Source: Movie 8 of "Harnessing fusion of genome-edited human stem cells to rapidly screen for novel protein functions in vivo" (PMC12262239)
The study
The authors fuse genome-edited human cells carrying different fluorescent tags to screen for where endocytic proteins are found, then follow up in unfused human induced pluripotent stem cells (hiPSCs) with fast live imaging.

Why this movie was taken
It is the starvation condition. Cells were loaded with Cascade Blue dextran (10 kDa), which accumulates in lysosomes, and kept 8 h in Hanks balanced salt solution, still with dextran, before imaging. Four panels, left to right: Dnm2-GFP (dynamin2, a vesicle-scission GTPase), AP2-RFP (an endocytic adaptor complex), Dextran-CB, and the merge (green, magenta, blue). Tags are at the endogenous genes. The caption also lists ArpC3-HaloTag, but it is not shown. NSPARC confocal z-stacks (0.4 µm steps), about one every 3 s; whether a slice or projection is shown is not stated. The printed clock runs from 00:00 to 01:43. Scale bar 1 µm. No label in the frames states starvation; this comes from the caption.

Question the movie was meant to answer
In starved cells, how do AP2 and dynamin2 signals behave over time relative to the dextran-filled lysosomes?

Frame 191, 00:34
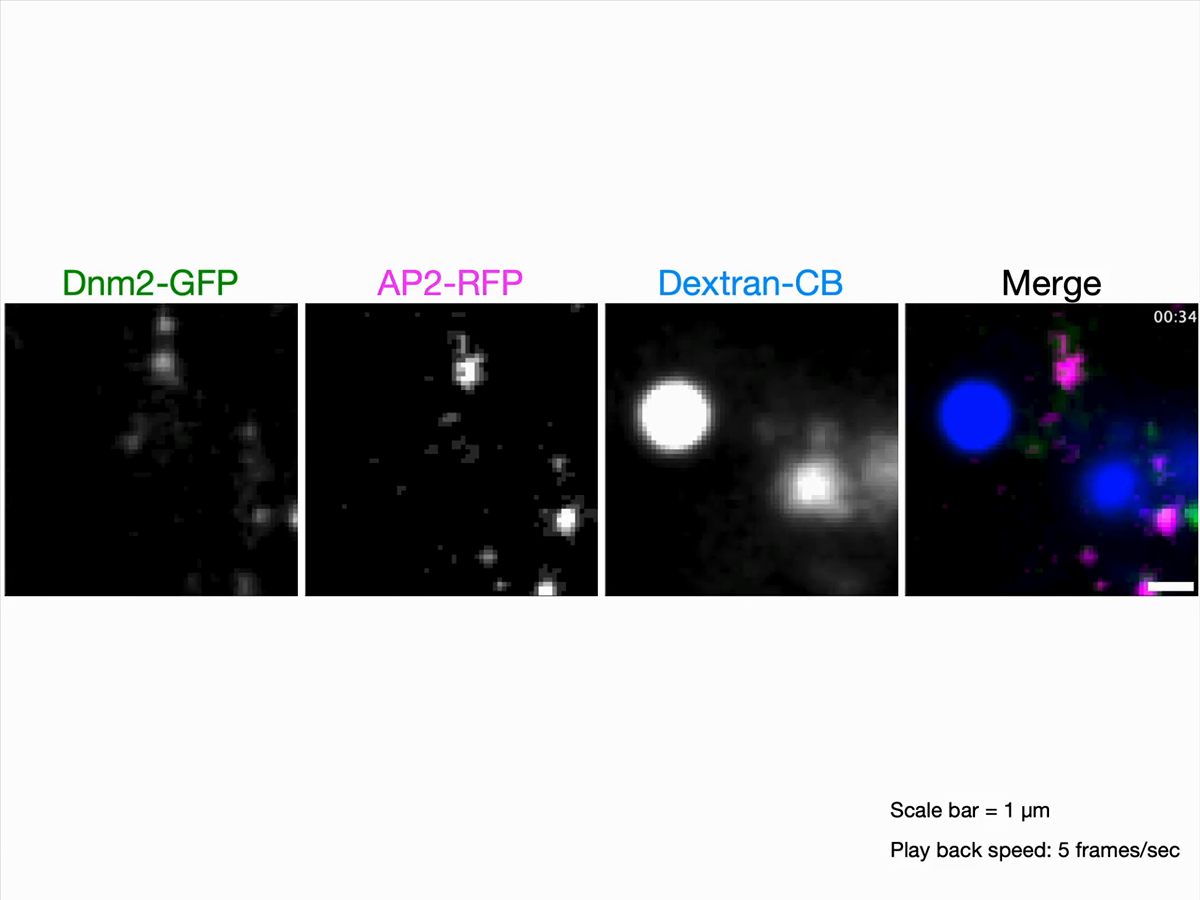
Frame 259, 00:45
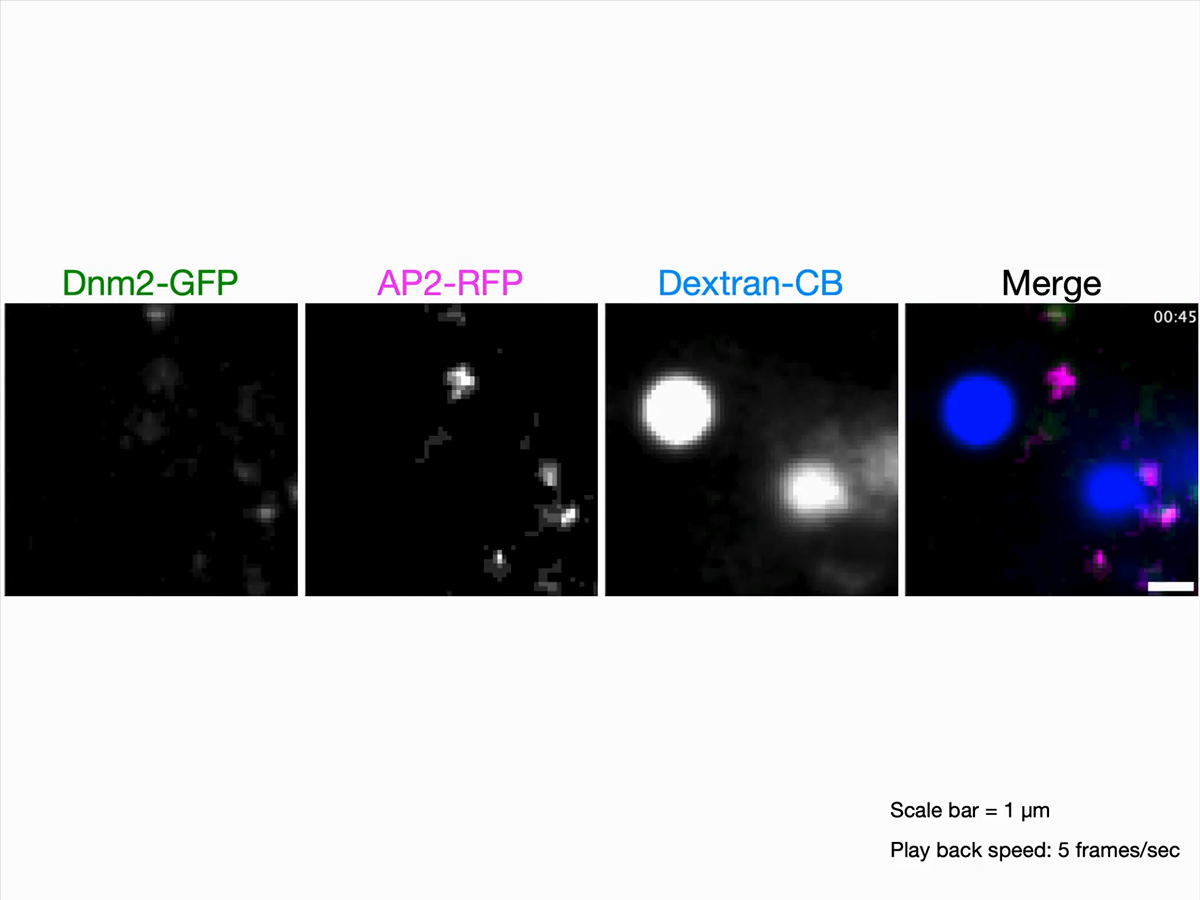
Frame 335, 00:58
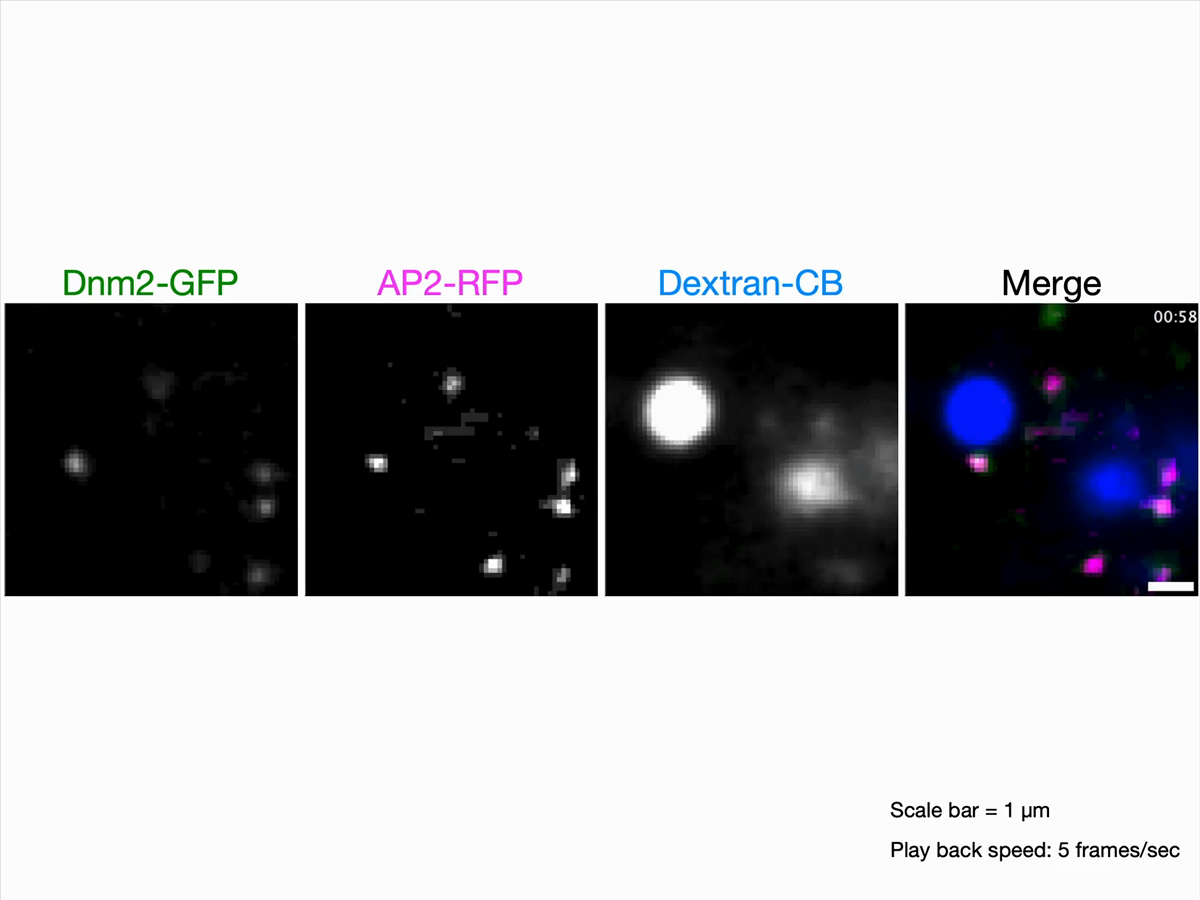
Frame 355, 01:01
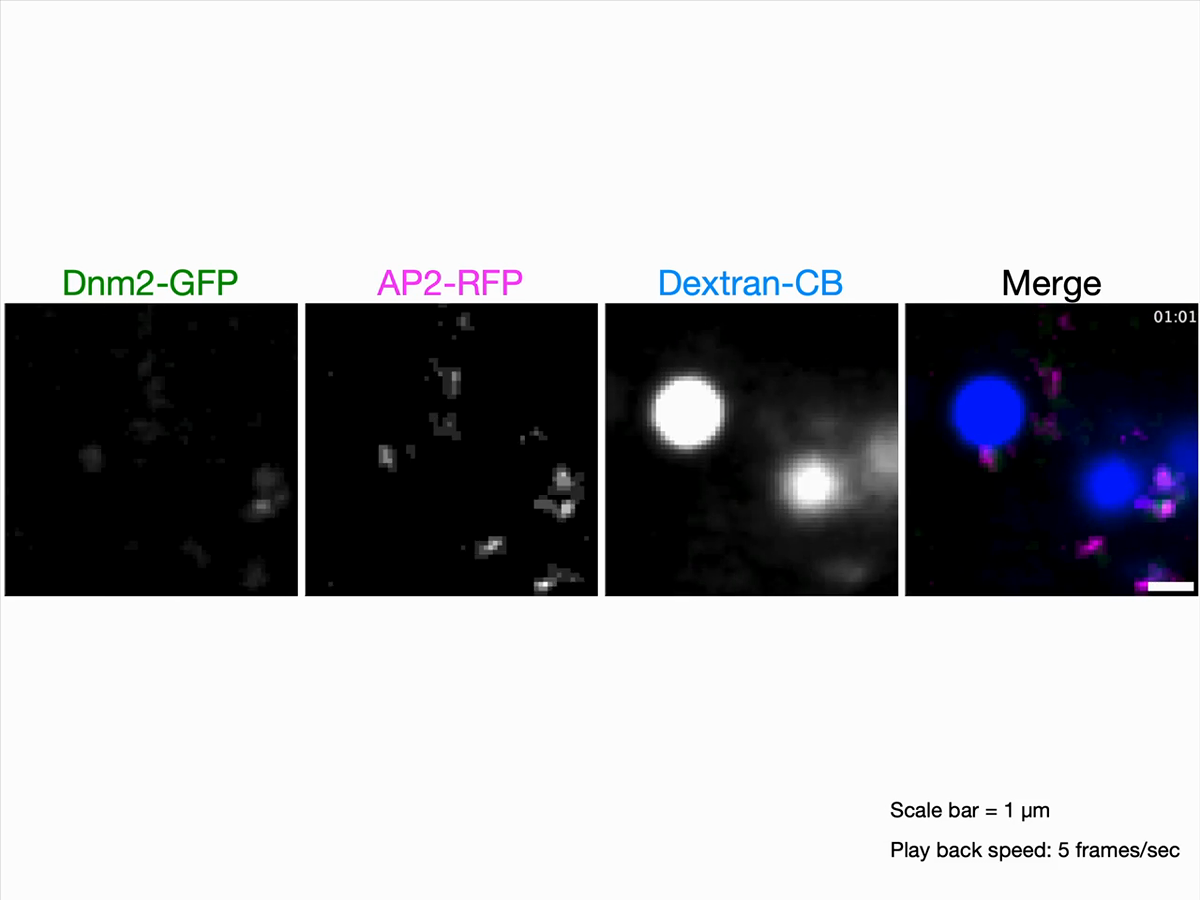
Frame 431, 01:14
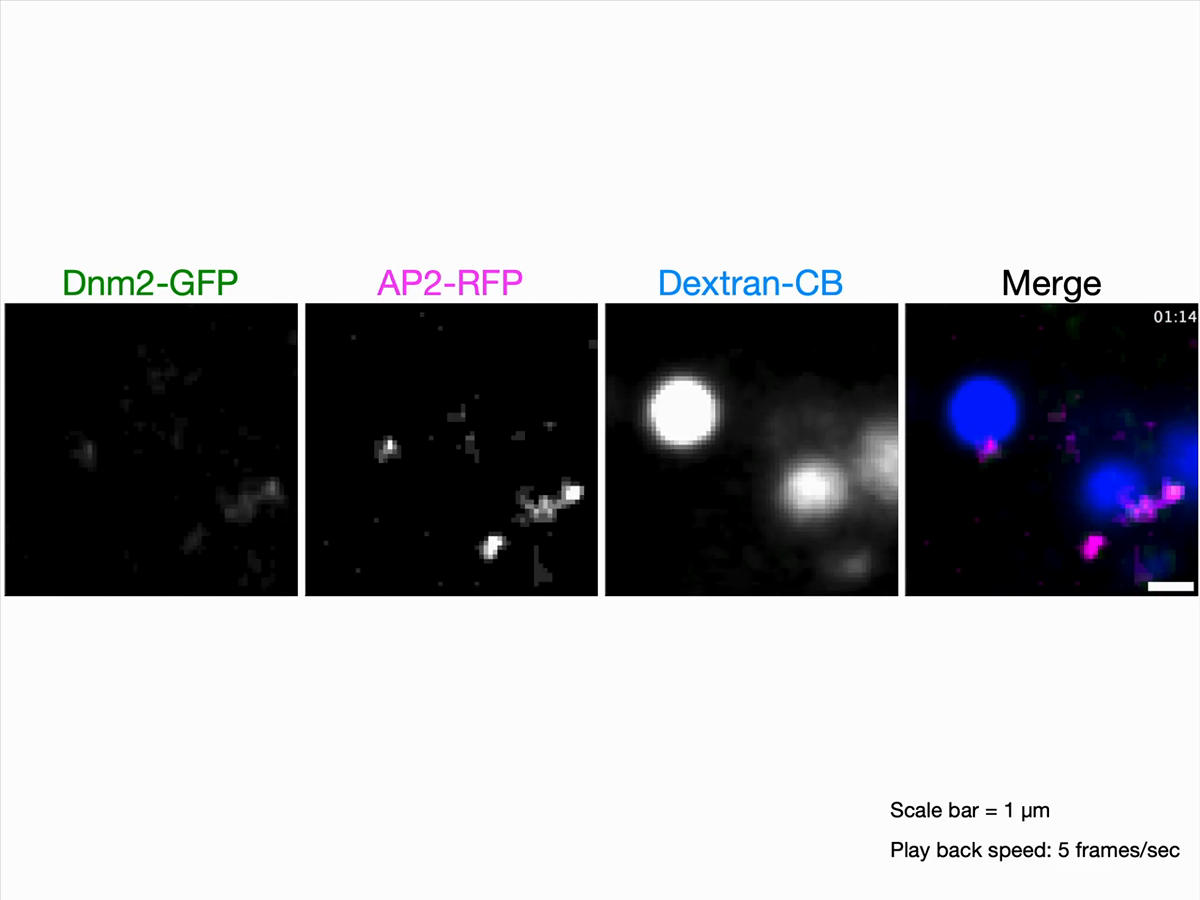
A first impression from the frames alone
Dynamin2 appears before AP2 at the lysosome rim, and AP2 then outlasts it. Seen: no punctum is visible here before about 00:54. A dynamin2-dominant spot is at the rim by 00:57, is double-positive at 00:58 and becomes AP2-dominant by 01:01. The notes place the dynamin2 peak at 00:56 and the AP2 peak about 3 s later. Known: at plasma-membrane pits AP2 arrives early and dynamin2 surges at scission. Inference: a dynamin-bearing carrier may have docked, AP2 may have been recruited after a fission event, or the rim assembly may not follow the usual coat order. No neck and no separating dextran bud are resolved, and this is a single event.

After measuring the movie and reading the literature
AP2 stays near lysosome edge after dynamin fades
In one starved stem cell, one spot carrying both AP2 and dynamin2 appeared beside a lysosome with no measurable order between the two proteins; dynamin2 then faded within about 5-8 frames while AP2 stayed almost to the end of the movie.

Dynamin2 pinches off coated vesicles; AP2 helps build the coat. At the cell surface AP2 normally comes first and dynamin2 surges late. The first reader thought this order was reversed at a starved cell's lysosome, with AP2 then remaining.

The decisive tests could not be run: there are no raw stacks, no lysosome-membrane or clathrin label, and no second starvation movie. This is 1 event at 1 lysosome. One test that could be run came out against docking: the spot does not follow the lysosome step by step (correlation 0.02 and 0.20), although it stays near the rim for over 40 frames.

The event itself is real. The lower rim is almost empty until both colours rise far above every other-sector control value from clock 55.

Dynamin2-first is not confirmed. The four panels change on different file frames and the green panel is one image off from the merge, so stills can mix moments. In the authors' merge neither colour clears control noise at clock 54 and both do at 55, when AP2 is already clear and dynamin2 weak. AP2 leads by one frame only with relative thresholds, so I claim a tie. Dynamin2's maximum is 2-3 frames earlier than AP2's, but AP2 saturates and has few grey levels, and mean times differ by 0.6 frame. Seconds are uncertain, since the clock ticks once per image while Methods give 3 s.

AP2 outlasting dynamin2 is confirmed for this spot: the dynamin2-to-AP2 ratio falls about sevenfold, without bleaching of whole-panel green. It is not special, though: 4 of 6 trackable puncta in this field, including this one, end AP2-positive and dynamin2-poor. Neither of two unstarved movies shows the sequence clearly.

The colours move together, so my best reading (about 50%) is a punctum that already carried both, entered the slice, lost dynamin2 and stayed. Arrival from another depth, membrane contact and scission are inferred or untested. A coat merely beside the lysosome (25%), or rim assembly with a non-terminal dynamin burst (20%), remain open; such bursts are documented at the plasma membrane.

The paper largely covers this. Fig 5F appears to show this spot as a double-positive still, and the text calls most events concurrent visitors. AP2 and clathrin on autolysosomes are known. What is left is one unremarkable spot whose dynamin2 fades before its AP2.

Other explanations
1. A coated structure at the plasma membrane or on another organelle beside the lysosome, without contact. For: no step-wise co-motion (0.02, 0.20); the same AP2-persisting behaviour in other tracks of the field; no membrane label. Against: a long stay close to the rim (mostly 35-47 px from a centre with radius about 33 px). About 25%.

2. Assembly at the lysosome rim with a non-terminal dynamin burst. For: AP2 marginally ahead as a fraction of maximum, weak later Dnm2 flickers (39 at clock 73, 44 at 79 and 86), and known non-terminal events at plasma-membrane coats. Against: onset is a tie against noise, no bud or neck resolved, no co-motion. About 20%.

3. Dynamin-bearing carrier docks first and then recruits AP2 (first reader). For: Dnm2 maximum 2-3 frames before AP2's, and one other track with Dnm2 3 frames ahead by threshold. Against: AP2 is clearly present at clock 55 (112) while Dnm2 is still weak (41). About 5%.

4. Bleaching or focus as the cause of Dnm2 loss. Flat whole-panel green argues against bleaching; AP2 re-brightening to 199 with Dnm2 at background argues against simple defocus, but a chromatic focus offset was not testable.

5. Out-of-step panels giving a false timing impression. The offset is real; that it shaped the first reading is inferred.

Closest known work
Nearest: PMC3062526 (passages opened): coats at the plasma membrane can persist after scission, with dynamin peaking at scission and later low-amplitude flickers. Same: transient dynamin, persisting coat. Differs: plasma membrane, scission assay, many events. Left as new: only that one such-looking spot sat beside a starved lysosome.

PMC12262239 (source; passages and Fig 5 opened): same movie; concurrent visitors and AP2-first formation reported; Dnm2 loss with AP2 retained not described.

PMC7773396 (passages opened): AP-2/clathrin on autolysosomes and reformation tubules. Same: AP2 at lysosomes under autophagy. Differs: the passages read give no Dnm2/AP2 timing.

PMC6697732 (passages opened): actin and clathrin-associated autolysosome budding at 8 h starvation; no AP2-dynamin order in the passages read.

Schulze 2013 (dynamin 2, autolysosomal tubules) seen only as a citation; PMC9337851 seen in search only. Neither opened.

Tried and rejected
Co-motion with the lysosome as evidence of docking: the position correlation failed the step-by-step test (0.02, 0.20), and steps against the second lysosome gave -0.51, -0.12.

AP2-first by one frame: seen only with fraction-of-maximum thresholds; against control noise it is a tie.

AP2 outlasting as unique to this rim: rejected, 4 of 6 tracks with late data show it, and at clocks 54-103 only 1.6% of 127 other AP2-peak detections have Dnm2 >110, against 25% of 102 in the first 20 clocks.

Same-file-frame panel comparison: rejected, panels are out of step. Whole-field channel-synchrony test: uninformative.

Own errors corrected: first crop and a one-tick merge shift in a check, fixed in checks. Media-8 lysosome tracking failed before about clock 30.

Not possible here: raw z-stacks, clathrin or LAMP1 label, channel-delay correction, alignment of many starved rim events.

